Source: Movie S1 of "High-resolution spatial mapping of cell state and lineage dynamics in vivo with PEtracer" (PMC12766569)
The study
The authors build PEtracer, a prime editing-based lineage recorder that writes heritable five-nucleotide marks into cells' DNA, read out by single-cell sequencing or by imaging. They use it in 4T1 cells, a mouse breast carcinoma line, in culture and in mouse lung tumours.

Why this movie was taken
It accompanies an in vitro experiment in which 4T1 cells carrying active lineage tracing components were sparsely seeded on coverslips, cultured for six days, then fixed in time and imaged for lineage marks. The movie is a direct live view to set beside those endpoint lineage maps. It is a single-panel, greyscale, label-free brightfield time-lapse (Incucyte) of 4T1 cells on a glass coverslip over six days. There is no fluorescent marker and no drug treatment is mentioned. The caption does not say whether these particular cells carry the tracing components. There are 67 frames; the frame interval is not stated (roughly 2 h if they evenly span six days). No clock or scale bar is visible in the frames supplied.

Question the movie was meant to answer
How do the cells and the groups they form behave on the coverslip over the days of culture?

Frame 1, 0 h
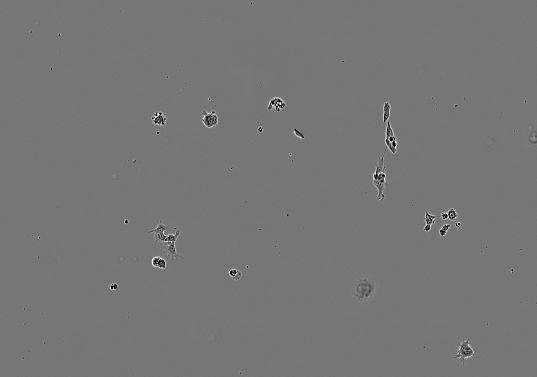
These are 4T1 cells, a mouse breast carcinoma line, starting a colony-forming experiment on glass. After settling, a 4T1 cell grips the adsorbed protein layer through integrins, spreads by pushing out actin-driven protrusions, then crawls and divides. In other work these cells mix epithelial and mesenchymal markers and keep E-cadherin, but their junctions are unstable (PMC11391819). In sparse culture their E-cadherin falls to about half, and they move as loose clusters joined by thin membrane tethers (PMC5862898), so daughters may stay connected while still roaming. Sparse seeding should let most islands descend from one or a few founders. The movie tests how far that holds: whether relatives stay together, scatter, or merge with neighbouring families, which matters for reading the endpoint lineage maps.

The population is now at its founder stage, with roughly a dozen cells or small groups separated by wide bare glass. Adhesion is uneven. Three elongated cells or cell clusters lie end to end, the lower ones linked by a thin process, and another small group extends pointed protrusions, so these have already attached and polarised. Others remain compact and lumpy; they may be still spreading, clumped or dying, and one frame cannot separate these. A blurred round body is probably a cell floating above the glass. Some founders already sit in pairs or clusters, either sisters or cells that landed together, so not every island need be clonal.

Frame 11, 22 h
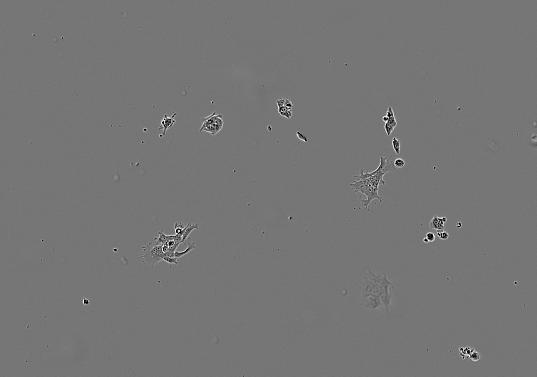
Contact and spreading, more than proliferation, are building the first islands. In the lower-left group, the pointed cells and the compact pair beneath them become one spread island by about 11 h. A nearby small cell moves closer and is no longer separate by 15 h, so it may have joined or detached. If these neighbours were unrelated founders, this island is already mixed.

The lowest group in the end-to-end chain flattens within 4 h, contracts around 11 h with a rounded cell at its edge, then spreads again, as adhesions and actin protrusions are probably remodelled. Division may contribute, but no mitosis can be resolved. The cells above stretch a thin link that breaks by 11 h, so contacts are not permanent.

Other founders barely expand. The lower-right cell loses its protrusions, stays rounded far longer than normal mitosis, and looks fragmented by 22 h, probably dying. The blurred body has spread in place, so it was not floating; it is probably attached at another focal plane.

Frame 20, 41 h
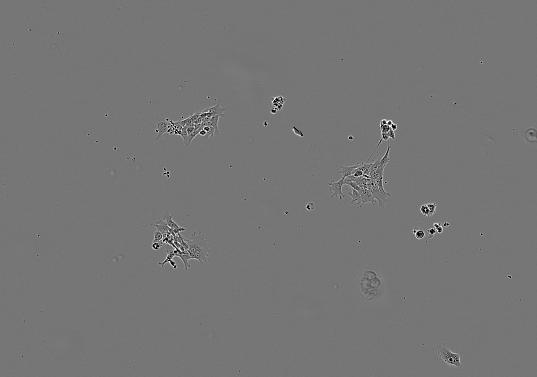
Cell migration and adhesion are now merging separate groups, and the islands are probably starting to grow by division. In the upper left, the small cell or group wanders away from its neighbouring cluster until about 28 h, then returns as the cluster spreads toward it. They join between 35 and 39 h and remain one elongated island, so unless the two groups were already related, it is mixed.

The rounded cell beside the central island seems to flatten onto its edge by 26 h. The chain above reaches the island by 35 h, then its upper cells contract into a clump, probably leaving a lower cell behind. Cells round up inside this island at 31 and 35 h and the island is larger by 41 h, which fits mitosis plus recruitment, though daughters cannot be followed.

The lower-right cell I called probably dying instead spreads and crawls, so at least some of its group survived. The compact groups on the right stay rounded and lobed, with poor adhesion or blebbing death both possible.

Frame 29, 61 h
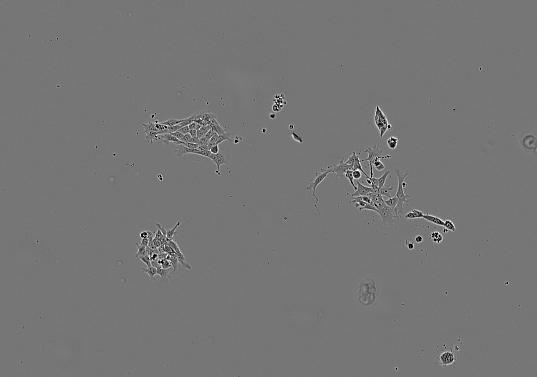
Cells are leaving and rejoining islands, so cohesion here is reversible. In the central island, an edge cell pulls away from 44 h, crawls free by 48 h, then extends a process back and appears to rejoin by 57 h. In other sparse 4T1 cultures, departing cells stay joined to neighbours by E-cadherin-anchored tethers, and about half of the tethers ended with the cell returning (PMC5862898); the same process could act here. By 61 h the island has loosened, with stretched arms, gaps and rounded cells, probably as traction and mitotic rounding strain its cadherin contacts; death of some rounded cells is also possible. A cell that returns keeps a family together, but one that settled elsewhere would scatter it.

The upper-left island does the same. Its far end stretches out by 48 h and sheds a spread cell at 50 h, which reaches back with a long process at 52 h and has probably rejoined by 55 h. The island still grows, with more cell outlines, probably through division. The lower-left island holds together.

The clump above the central island loses its link by 44 h, spreads into a spindle-shaped group, then leaves a rounded cell separate by 61 h. On the right, one compact group spreads by 48 h and becomes a chain reaching toward the island, so its poor adhesion was delayed spreading, not death; its neighbours remain rounded. The lower-right cell rounds up again amid debris, so its survival is uncertain.

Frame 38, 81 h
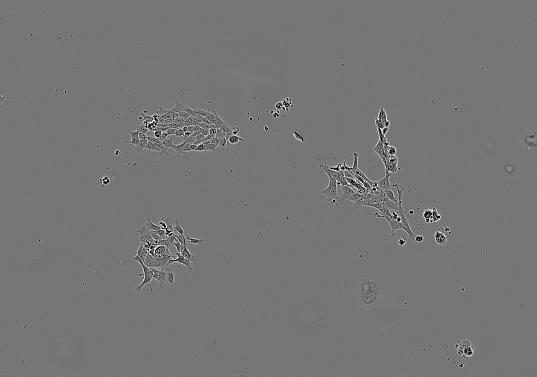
The islands are exchanging cells with their surroundings while they grow. In the central island, the outstretched left cell tears free by 65 h, trailing thin fibres that are either rear contacts still gripping the glass or stretched tethers to its neighbours. It wanders until 72 h, when a fine fibre points back toward the island, and appears to rejoin by 74 h, a second leave-and-return. Two small rounded bodies sit at that edge then, so it may have rounded up or divided on arrival. The island also extends a column of cells that reaches the spindle-shaped group above by about 70 h, and both stay joined. Because the upper clump had split from this chain, this reunites possible relatives.

The right chain collapses into a ball by 65 h and looks lobed at 81 h, so its earlier spreading was not stable; rounding, blebbing, division or early death could all look like this. A spread cell beside it, from either the chain or the island, joins the island's edge by 79 h.

The lower-left island opens a gap at 74 h that partly closes, probably as traction outpaces cadherin contacts. A rounded cell separates from it by 68 h, possibly dying. The upper-left island enlarges cohesively with more cell outlines, as expected from division.

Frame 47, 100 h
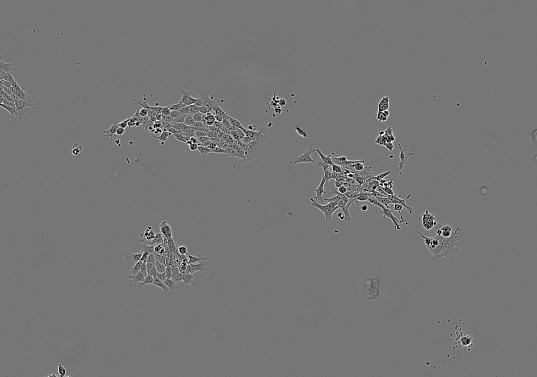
The islands are still trading cells across their margins, with breaks and contacts forming within hours. The column that had reunited with the central island splits by 87 h. Its upper group stays apart and its lower clump sits against the island until about 96 h, then is separate, so that reunion was temporary. The island's left edge cell stretches on a thin tether, comes free by 94 h and touches the island again by about 98 h. A spread cell newly isolated on the right probably also left it.

On the right, the lobed ball left by the collapsed chain rounds up by 83 h. A spread cell at the island's lower edge reaches it by 87 h, and the ball flattens into a spread body by 92 h, so those cells survived. A file of cells then bridges the island to this group until about 96 h and breaks by 98 h. A broad spread cell or group remains there at 100 h, from the ball, the island or both, beside bodies that have become compact again.

The upper-left island packs tightly and its spread area grows about 1.6-fold since 81 h, probably by division, before its left end loosens into a string with rounded cells. The lower-left island reopens and closes gaps without dispersing. Another island advances in from the left, a possible future merger.

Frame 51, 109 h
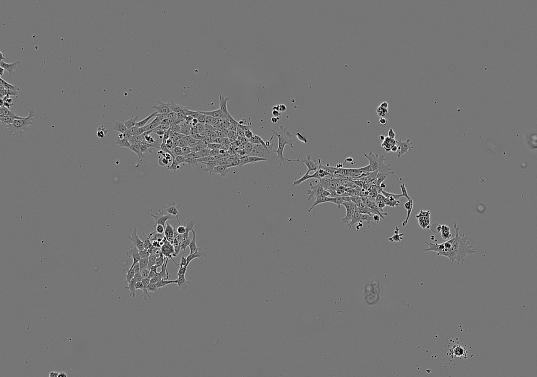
A cell is now crossing between two islands, so mixing here can happen one cell at a time. The left edge cell of the central island, which had come free and returned by 100 h, separates by 103 h and crawls across bare glass. By 107 h it lies against the upper-left island, with a long process trailing back. At 109 h it sits in the gap with that process nearly touching its old island, so it could still settle with either one or bridge them.

The central island meanwhile draws in its arms, closes gaps and flattens into a denser sheet, probably as cadherin contacts re-form. A rounded cell at its left margin at 103 h, followed by two smaller ones at 105 h, suggests division. On its right, a stretched cell breaks off and shrinks into a lobed body, and the lone spread cell joins a compact group.

The upper-left island reabsorbs its string of cells. The lower-left island stretches into columns around a large gap but holds together. The island entering from the left loosens rather than advances, so that merger looks less imminent than I suggested.

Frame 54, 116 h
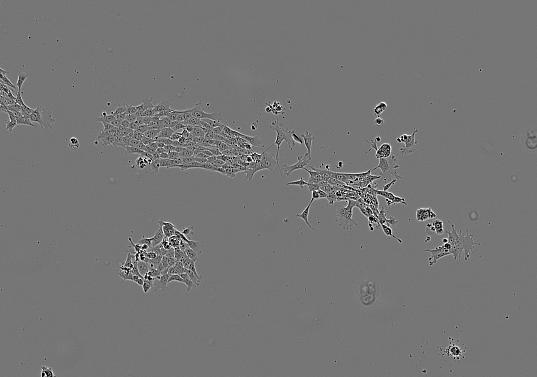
The two upper islands are now linked by a loose relay of single cells. The crossing cell shows two cell bodies by 111 h, from division or a hidden neighbour. By 113 h they part: one lies against the upper-left island, the other stays in the gap. At 116 h a short file of cells reaches from the gap to the central island's corner, so if they are sisters, one family could be split between islands.

The central island loosens again, with one left-edge cell almost free and another stretched on a thin tether, probably as crawling edge cells outpull their cadherin contacts. On its right, the broken-off cell and lobed body meet the island's lower strand by 113 h, so that loss was temporary. Its broad upper-right cell contacts a compact group, which splits from its spread companion.

The upper-left island lengthens into a dense sheet of aligned cells, probably through division plus collective spreading. The lower-left island closes its large gap. The island on the far left advances again.

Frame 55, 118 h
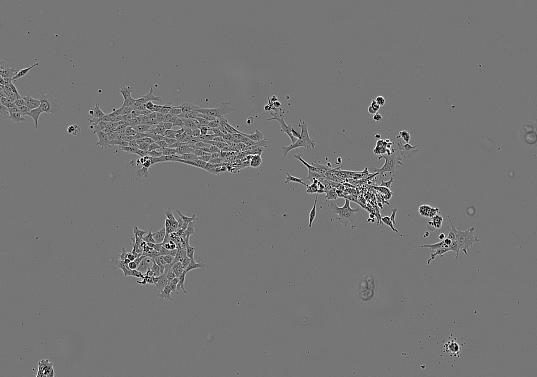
The relay between the two upper islands has come apart, and its cells now form a small group of their own. The cell beside the upper-left island and the one touching the central island's corner both draw in toward the cells between them. Three or four cells now huddle in the gap, attached to neither island. Their new contacts probably held better than the thin links outward. If they came from both islands, this group is mixed from its start, but their origins cannot be traced.

The upper-left island also pulls back its near end, where a large rounded body appears, either a mitotic cell or a small clump. In the central island, the tethered lower-left cell contracts into a spindle held only by a very thin link, while the other left-edge cell keeps a thin tail to a newly bunched margin. The right-hand arms retract, probably by actomyosin contraction. The compact group above breaks into lobes, possibly dying.

The lower-left island loosens and reopens a gap.

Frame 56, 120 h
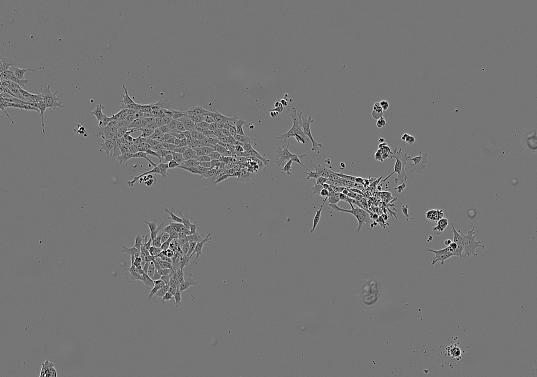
Traction at the margins is pulling cells off the central island, while the gap group also splits. The gap cells now form an upper cluster and a lower pair. The island's left-edge cell has left its tether, and the lower pair sits just above where it was, so it has probably joined a gap cell there. That would make the small group mixed, and a thin process from the pair already nearly reaches the island's corner.

On the island's right, the upper spread cell becomes a spindle drawing out a long tail toward it. Small cells now lie alone where the lower strand and right margin had been, probably because their contacts snapped. The lower-left spindle still keeps its thin link to the island.

The upper-left island flattens and widens, its cell borders clearer. Its rounded body is now granular and lobed, favouring a clump or dying cells over mitosis. The lower-left island closes its gap again.

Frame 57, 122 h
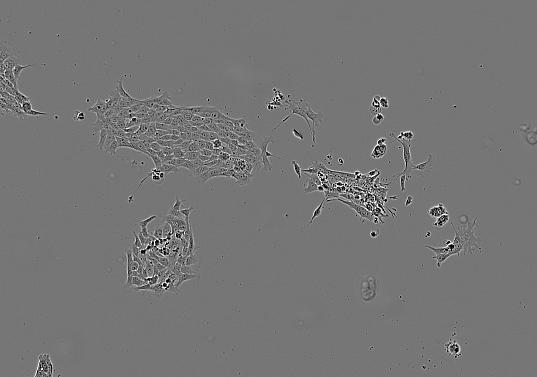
The small gap group is breaking up again, and its cells now appear to be splitting between the two upper islands. Its lower pair is gone: a spindle cell lies against the central island's corner, and a spread cell sits at the upper-left island's near margin, pointing a thin process back across the gap. These are probably the former pair, although the spread cell could instead have crawled out of that island. The upper cluster stays spread and draws out long, fine tails toward both islands, so its cells are pulled both ways and the mixed group I proposed has not lasted.

The central island draws in its lower spread cell as a taut, curved edge, probably by actomyosin contraction, leaving one rounded cell outside. On its right, the spindle's tail has thinned to a faint strand, and the cell now lines up with a small neighbour.

Two cells round up inside the upper-left island, possibly for mitosis. The lower-left island compacts into a block. Beside the gap group, the lobed cluster crumbles into granules, favouring death.

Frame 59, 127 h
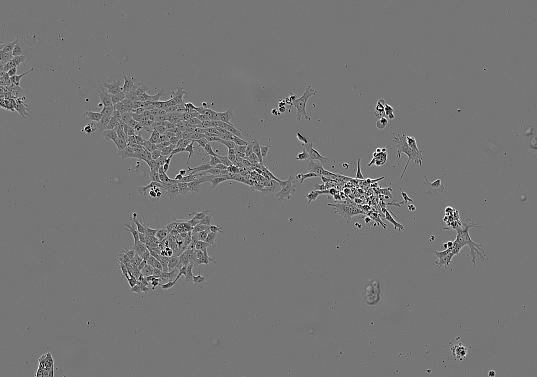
The upper-left island is tearing open inside while its near end advances on the central island. A small hole opens beside a rounded cell by 124 h, and by 127 h two large gaps are bordered by stretched cells, probably because the advancing margin pulls harder than the cadherin contacts inside can hold. A broad cell now leads that margin and nearly touches the central island's left edge, so whole islands, not only single cells, could soon meet.

The gap cells also shift. The spindle at the central island's corner moves off by 124 h, while the upper cluster reaches out a fan-shaped cell. By 127 h probably these two lie together against that corner, so my idea of the gap group splitting between islands was premature.

The central island takes back its lower-left spindle by 124 h, then frays into separate arms. A small body left where the upper-left island's trailing process had ended now probably caps the spreading lower-left island, either as a transferred cell or a fragment.

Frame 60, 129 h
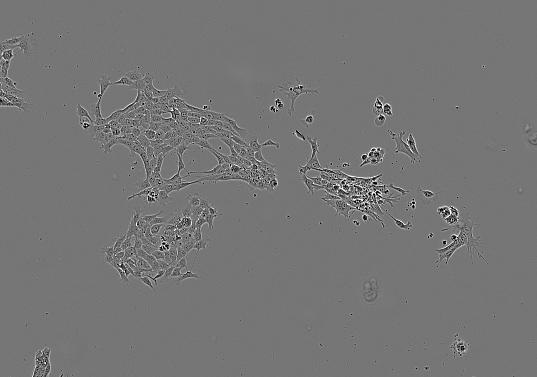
The upper-left island pulls back its leading margin, so the whole-island contact I thought close now looks less imminent. Its broad front cell is no longer spread there; the near end is blunt and crowded, with a small rounded body at its tip. Meanwhile a new hole opens at its far end and the inner gap widens between stretched strands, probably because contractile tension is redistributed when the front loses its grip.

The gap cells instead bind to the central island. The pair at its corner becomes a two-cell column rooted in the margin, and the arms below close into a loop, so recruitment there is firmer, although a small rounded body beyond the column stays unattached. On the right, the small cell parts from its lobed neighbour and lies near the island's edge, while the lower-right spindle appears to pull free. The spread cell above retracts its long tail.

The lower-left island fills its gaps and shifts toward the upper-left one, nearly touching it, now the likelier merger.

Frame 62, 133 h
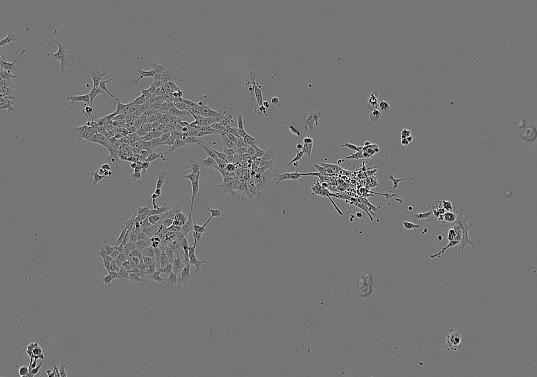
The two left islands meet and then part again, possibly leaving cells on the wrong side. By 131 h the lower-left island touches the upper one's stretched lower strands, but by 133 h those strands have snapped or pulled back, probably because island contraction outpulled the new contacts. A stretched column now tops the lower island and a granular cell group lies stranded between them; either could include cells from the upper island.

The upper island draws into a denser sheet as its inner gap opens outward, while its far arch breaks and leaves a small group on a thin tether. A cell from the far-left island crawls toward that group.

The gap column has come off the central island's corner, so I was wrong that recruitment there was firmer. One of its cells is now rounded, possibly for mitosis. A cell from the central island instead reaches on a long tail almost to the upper island's respread front, making that contact likely again. On the right, the two spread cells have collapsed into a lobed body, possibly dying.

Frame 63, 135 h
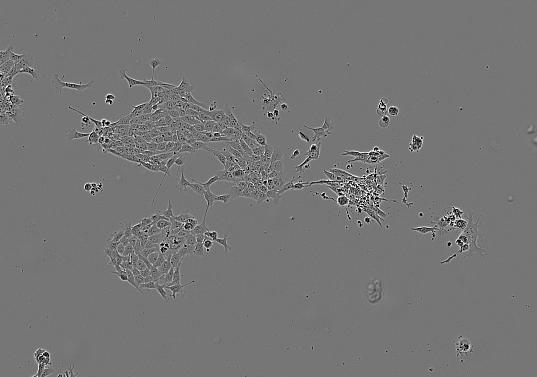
A central-island cell now bridges the gap to the upper-left island, giving the two groups a one-cell link. Its long tail still reaches into the central island while its front meets the other margin; such a cell could hold the islands together or be pulled out of either.

The two left islands also reconnect: the column topping the lower one swings over and joins cells at the upper island's near end, leaving a thin strand below. The parting I described was therefore brief, and these intermediate cells could settle on either side. A spindle cell, probably from the stranded group, lies against the upper island with a thin tail behind it. That island also draws in its tethered far group, probably by contraction.

Below the central island, a large rounded cell replaces a spread one, possibly for mitosis. The compact group just above flattens again, so it is still adherent, whereas the lobed body farther out turns granular, favouring death.

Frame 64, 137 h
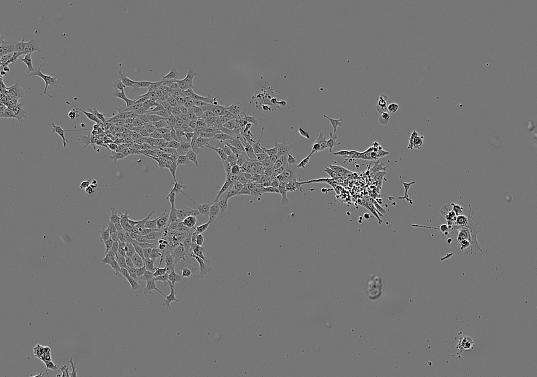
The two left islands now join through two arms of cells, making their merger sturdier than the earlier brief touches. One arm descends from the upper island's inner edge and the other from its near end, where the swinging column had bound. They enclose bare glass, and their curved edges suggest shared tension, so relatives could now mix by crossing either arm.

The upper island's near end also advances to the bridging cell, whose body becomes hard to separate from that margin while a taut process still reaches the central island. It is probably being recruited across, though island identity remains uncertain. A small gap cell probably spreads onto the same margin, and the gap column stretches into a chain reaching toward it.

At the upper island's far end, one cell pulls away on a thin tether, while the far-left crawler probably turns back. The large rounded cell below the central island is replaced by a lobed, granular patch, leaving division or blebbing possible.

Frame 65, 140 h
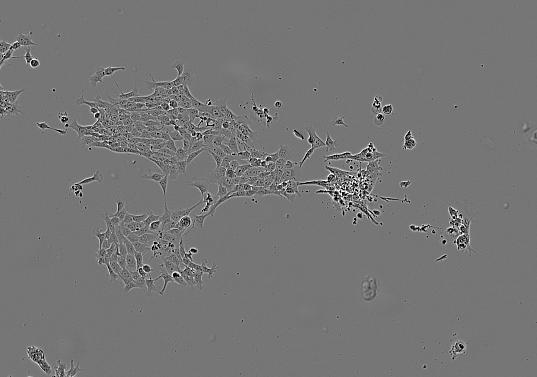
The two arms joining the left islands are thinning under tension, so the merger still holds but is weaker than I implied. The inner arm is reduced to a taut spindle on a fine strand. The near-end arm is narrower, with a lobed cluster beside it, perhaps shed from it.

The upper island's near end creeps closer to the central island, shortening the bridge. A small gap cell now sits on that margin and the gap chain's tip nearly touches it, while the chain's outermost cell has broken free. Recruitment is therefore favouring this margin, one cell at a time.

Within the central island, a newly spread, fan-shaped cell closes the space to the right end of the compact group above. Its core stays granular with more fragments around it, which favours death over division there, and the lone spindle to its right contracts to a small body with short arms, leaving scraps of its long processes.

At the upper island's far end, the arch has gone and a spread pair lies free, probably torn from it. The far-left crawler has probably returned home and rounded up, possibly for mitosis.

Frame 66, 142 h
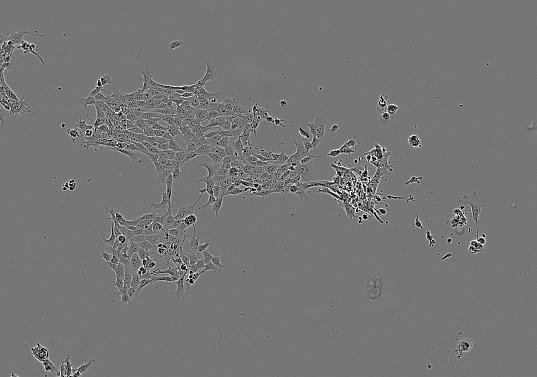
The upper-left island now meets the central island along its near margin. That margin reaches the base of the arm that had bridged them, leaving almost no gap, and the chain of gap cells is rooted on the same margin. Cells of uncertain origin therefore end up along a shared border.

On the central island's other side, the compact group loses its outstretched arm, which breaks off as a free trio of cells between the two islands. The fan-shaped cell that closed the space at the group's right end still holds as a strand, so that connection persists under tension. The core remains granular, favouring death there.

Between the left islands, the inner arm thickens as cells move into it, but the near-end arm narrows to a fine or broken contact, so tension probably shifted to the inner one.

At the upper-left island's far side, the torn-off pair probably rejoins as one cell escapes above a taut, curved edge. In the far-right group, a cell I might have counted as dead spreads on a long tail.

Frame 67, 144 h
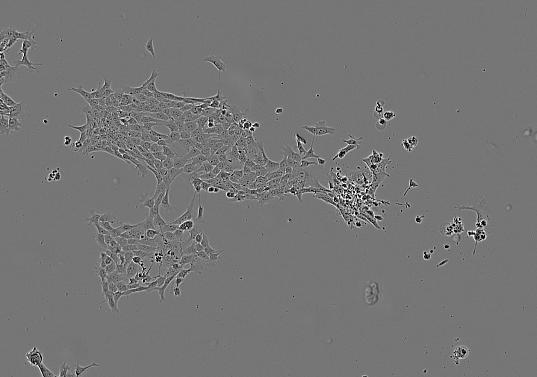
The upper-left island consolidates its border with the central island, turning their contact into a continuous cell bridge. Its sheet fills much of the bay at its near end, probably by collective spreading and new cadherin contacts. The central island's side looks poor: its core is more granular and its upper edge has crumbled into fragments, probably through death, so the joined border may increasingly belong to the healthier sheet.

Cells still escape. The upper-left island's corner cell pulls free with its tail pointing back to the margin, and the outer cell of the gap column spreads away on a thin tether, so that column was less firmly rooted than I suggested. Between the left islands, the inner arm holds while the near-end margin retracts, leaving taut strands and a small cell between them.

At the end of culture, three islands form one connected network with free cells around it. Spatial neighbours here need not be close relatives, although mixing cannot be measured without lineage marks.

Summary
The 4T1 cells build islands through adhesion, crawling and probably division, while traction at the margins keeps pulling cells away. At 0 h, about a dozen founders or small groups lay on bare glass, some already paired. Contact and spreading assembled the first islands by 22 h, and two upper-left groups merged between 35 and 39 h. From 44 h, edge cells of the central island tore free and often returned, and the upper-left island shed and probably regained a cell at 50–55 h, so cohesion was reversible. The upper-left island then roughly doubled its spread area between 100 and 144 h and the lower-left grew about 1.8-fold, as expected from division, though no mitosis could be followed through to daughters. The central island stopped expanding at about 100 h. From 107 h, single cells crossed or filled the gap between the two upper islands, forming short-lived groups. The left islands touched at 131 h, parted, and were joined by two arms at 137 h, of which the inner one held. One cell bridged the upper-left and central islands from 135 h, and their margins met between 142 and 144 h. The central core meanwhile became granular, probably through death, and several right-hand groups never grew.

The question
The movie partly answers it. Islands mostly grow as cohesive, slowly shifting sheets, but they exchange cells with their surroundings and fuse. The growth shows between 0, 100 and 144 h, leaving and rejoining at 44–57 and 65–74 h, single-cell crossing at 107–116 h, the one-cell bridge at 135 h, and fusion at 137–144 h. Founders also fare very differently. The movie therefore suggests that spatial neighbours will often be relatives, with mixing likeliest at margins and joined borders. It cannot show how much mixing occurs: the cells are unlabelled, daughters cannot be followed at roughly 2 h intervals, and only one field is shown.

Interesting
Island fate diverges in shared medium. The central island keeps about the same area, or slightly less, from 100 to 144 h while both left islands nearly double. Its core turns more granular from about 116 h and fragments by 144 h, and some right-hand groups stay compact throughout. This could reflect heritable differences or local conditions, and would bias which lineages survive to fixation. I am confident of the divergence, less so of death. A live caspase reporter with barcoded founders would test it.

Edge cells often return to the island they left. In other sparse 4T1 cultures, E-cadherin-anchored tethers restrain departing cells, and about half of the tethers completed a departure-and-return cycle (PMC5862898). The thin fibres here would fit that, but retraction fibres on the glass or chance re-encounter would too. I am confident that returns occur, though some identities are uncertain, and unsure of the cause. Labelled-cell tracks at minute intervals could be compared with a persistent random walk, with and without E-cadherin.

Joined islands develop taut, curved edges, and one arm thickens as another thins (140–142 h). Tension may be shared across many cells and decide which mergers last. My confidence is moderate. Laser cutting, traction force microscopy or myosin II inhibition could test this.

